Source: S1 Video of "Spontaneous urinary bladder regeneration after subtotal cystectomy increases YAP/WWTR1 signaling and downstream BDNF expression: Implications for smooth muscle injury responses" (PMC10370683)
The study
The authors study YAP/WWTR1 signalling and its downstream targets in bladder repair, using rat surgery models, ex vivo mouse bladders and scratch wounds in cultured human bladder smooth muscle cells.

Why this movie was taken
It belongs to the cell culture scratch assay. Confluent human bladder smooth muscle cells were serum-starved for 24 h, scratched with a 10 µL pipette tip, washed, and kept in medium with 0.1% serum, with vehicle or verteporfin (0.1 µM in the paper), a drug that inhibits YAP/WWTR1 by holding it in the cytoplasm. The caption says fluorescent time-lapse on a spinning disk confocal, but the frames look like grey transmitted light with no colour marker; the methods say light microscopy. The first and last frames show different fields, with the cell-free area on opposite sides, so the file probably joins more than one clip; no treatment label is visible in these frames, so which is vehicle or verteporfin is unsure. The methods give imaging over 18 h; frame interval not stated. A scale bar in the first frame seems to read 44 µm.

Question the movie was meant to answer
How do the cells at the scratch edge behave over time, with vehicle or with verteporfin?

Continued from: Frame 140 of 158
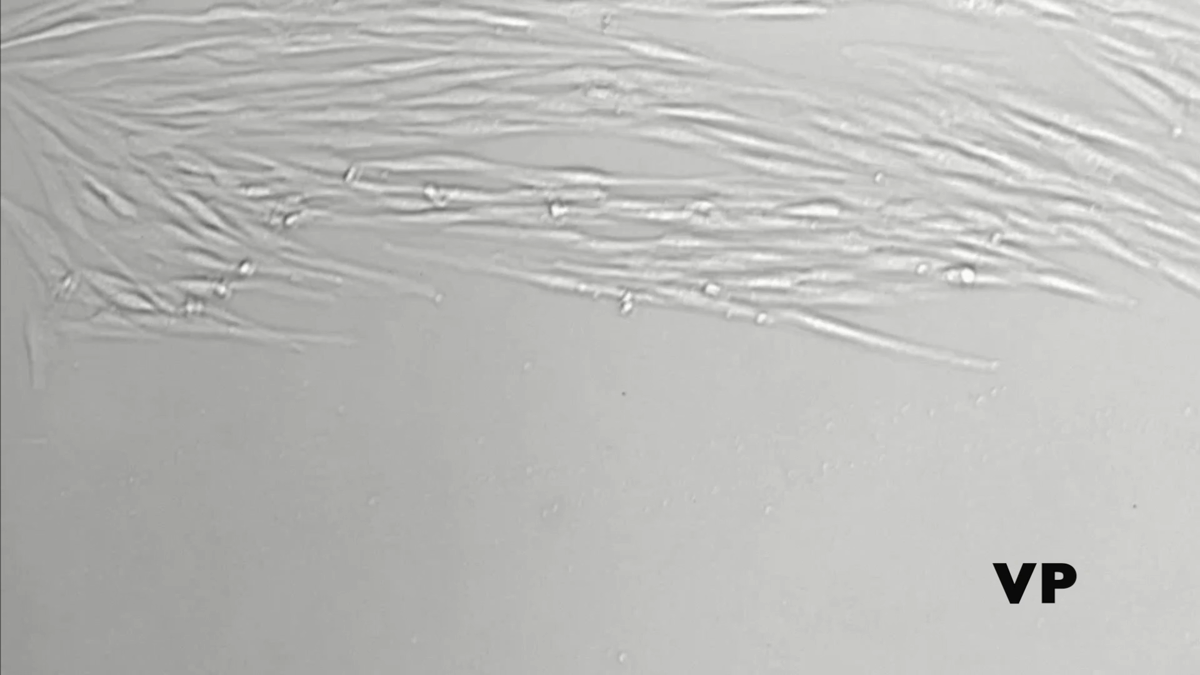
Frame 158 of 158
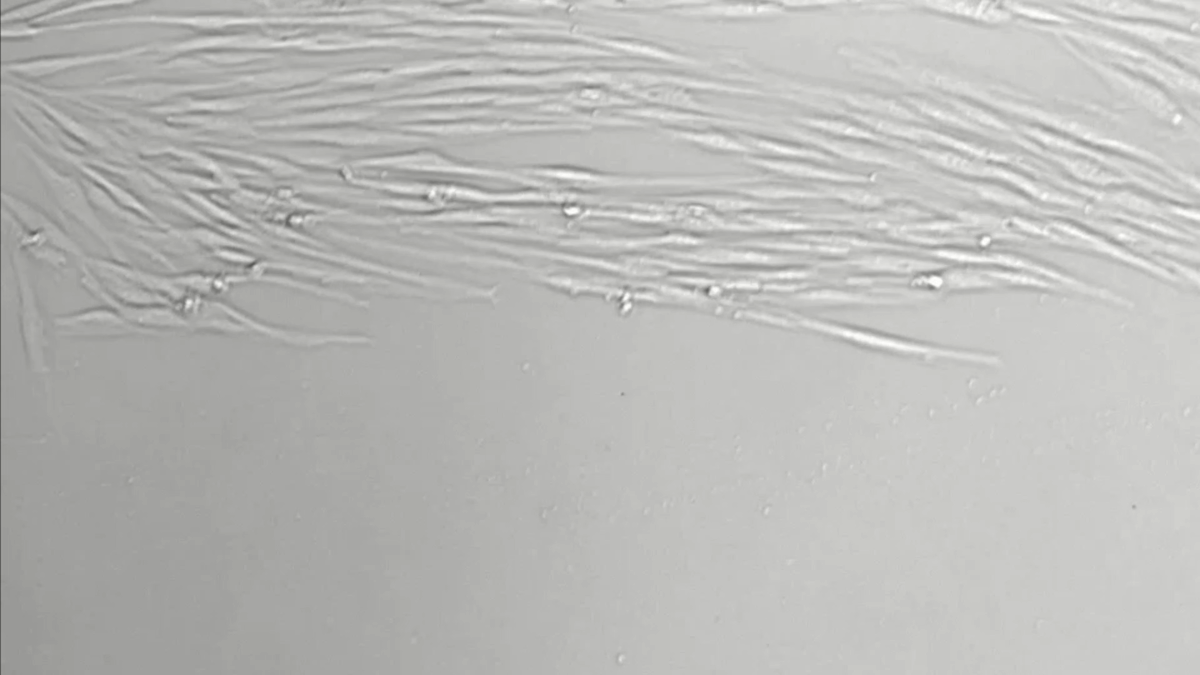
Verteporfin-treated cells finish the clip still moving but without real invasion: none has left the sheet, whereas vehicle cells had sent individuals well ahead over a similar number of frames. At the torn end the upper slim process now gains the most ground, while the lower one, which had led, nearly stops. The outermost spindle holds its tip almost fixed, yet its thick body keeps sliding into the gap-side process, farther than in the previous interval, leaving a thinner stretch behind it. Actin growth, adhesion and traction therefore probably still work; what is missing is fast, sustained tip advance and escape from the sheet.

Ahead of the upper process, an edge spindle loses its faint rearward extension, perhaps a tail letting go or withdrawing as the other cell approaches. The steep corner process broadens but gains no clear ground, so its heading did not become crawling. The compact body slips farther back, favouring passive cargo.

This fits YAP/WWTR1 supporting migration, probably through adhesion and cytoskeletal genes; in other cells YAP drives genes for integrins and focal adhesion proteins (PMC5440673). Edge-parallel alignment, one field per condition and off-target drug effects leave that unproven.

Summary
Bladder smooth muscle cells at a scratch lose neighbours on one side and can crawl into the space, normally by actin-driven protrusion, integrin grip and actomyosin pulling. YAP/WWTR1, known elsewhere to support adhesion and cytoskeletal genes (PMC5440673), cannot be seen here. The frame interval is unstated, so times are frames.

Vehicle cells (frames 1-79) begin as parallel spindles and first probe with their tips. By frame 24 bodies follow in slanted bundles; by 44 some cells turn more steeply into the gap; by 64 individuals run well ahead, one body moving roughly 110 µm. By 79 the foremost cell has gained more ground and spread sideways, while the sheet behind has loosened, two cells there have probably rounded and blebbed (frames 54 and 75), and much of the gap remains open.

Verteporfin-treated cells (frames 80-158, a second culture) stay attached and lie mostly along the edge. They barely advance by frame 100. One cell deep in the sheet divides at frames 113-120. From 120 to 158 the torn strip resolves into spindles with slim processes and the outermost cell's body creeps forward, but no cell leaves the sheet.

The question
The movie answers this partly. Vehicle edge cells protrude, move their bodies forward and send individuals into the gap (compare frames 1, 44 and 79). Verteporfin-treated edge cells still lengthen processes, mostly along the margin, and at least one body slides slowly forward, but later and without leaving the sheet (frames 80, 120 and 158). Neither culture closes the gap in view. The contrast fits YAP/WWTR1 supporting invasion, but does not prove it: the movie shows one field per condition, the treated cells started parallel to the edge, only the vehicle frames carry a scale bar, and equal magnification and frame intervals are not confirmed. Off-target drug effects also remain possible; in endometrial cancer cells verteporfin acted partly independently of YAP (PMC5438678).

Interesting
1. Cells in both cultures extend mainly along their own axes, so sheet alignment may set how fast a gap fills. I am fairly confident of the pattern, less of its effect. Scratching aligned sheets parallel and perpendicular to the cells, with and without drug, would separate alignment from YAP/WWTR1.

2. The outermost verteporfin-treated cell shifts its body into its process while the tip gains less (frames 120-158), and another treated cell completes mitosis. The drug may slow tip advance and escape from the sheet rather than stop traction or the cell cycle; I am confident of both events, but my confidence in that cause is low. Traction force microscopy with paxillin and actin reporters, plus YAP/WWTR1 knockdown and a drug-resistant rescue, would test this.

3. The vehicle leader opens into a crosspiece about 140 µm wide after crawling as a spindle (frames 75-79), and the far-end cell threw out a similar arc earlier (from about frame 52). Leaders may be choosing a new heading once free of neighbours, or showing only the rim of a thin lamella. I am confident of the shape, unsure of the cause. Membrane and actin labelling, longer tracking and micropatterned lines would distinguish these.

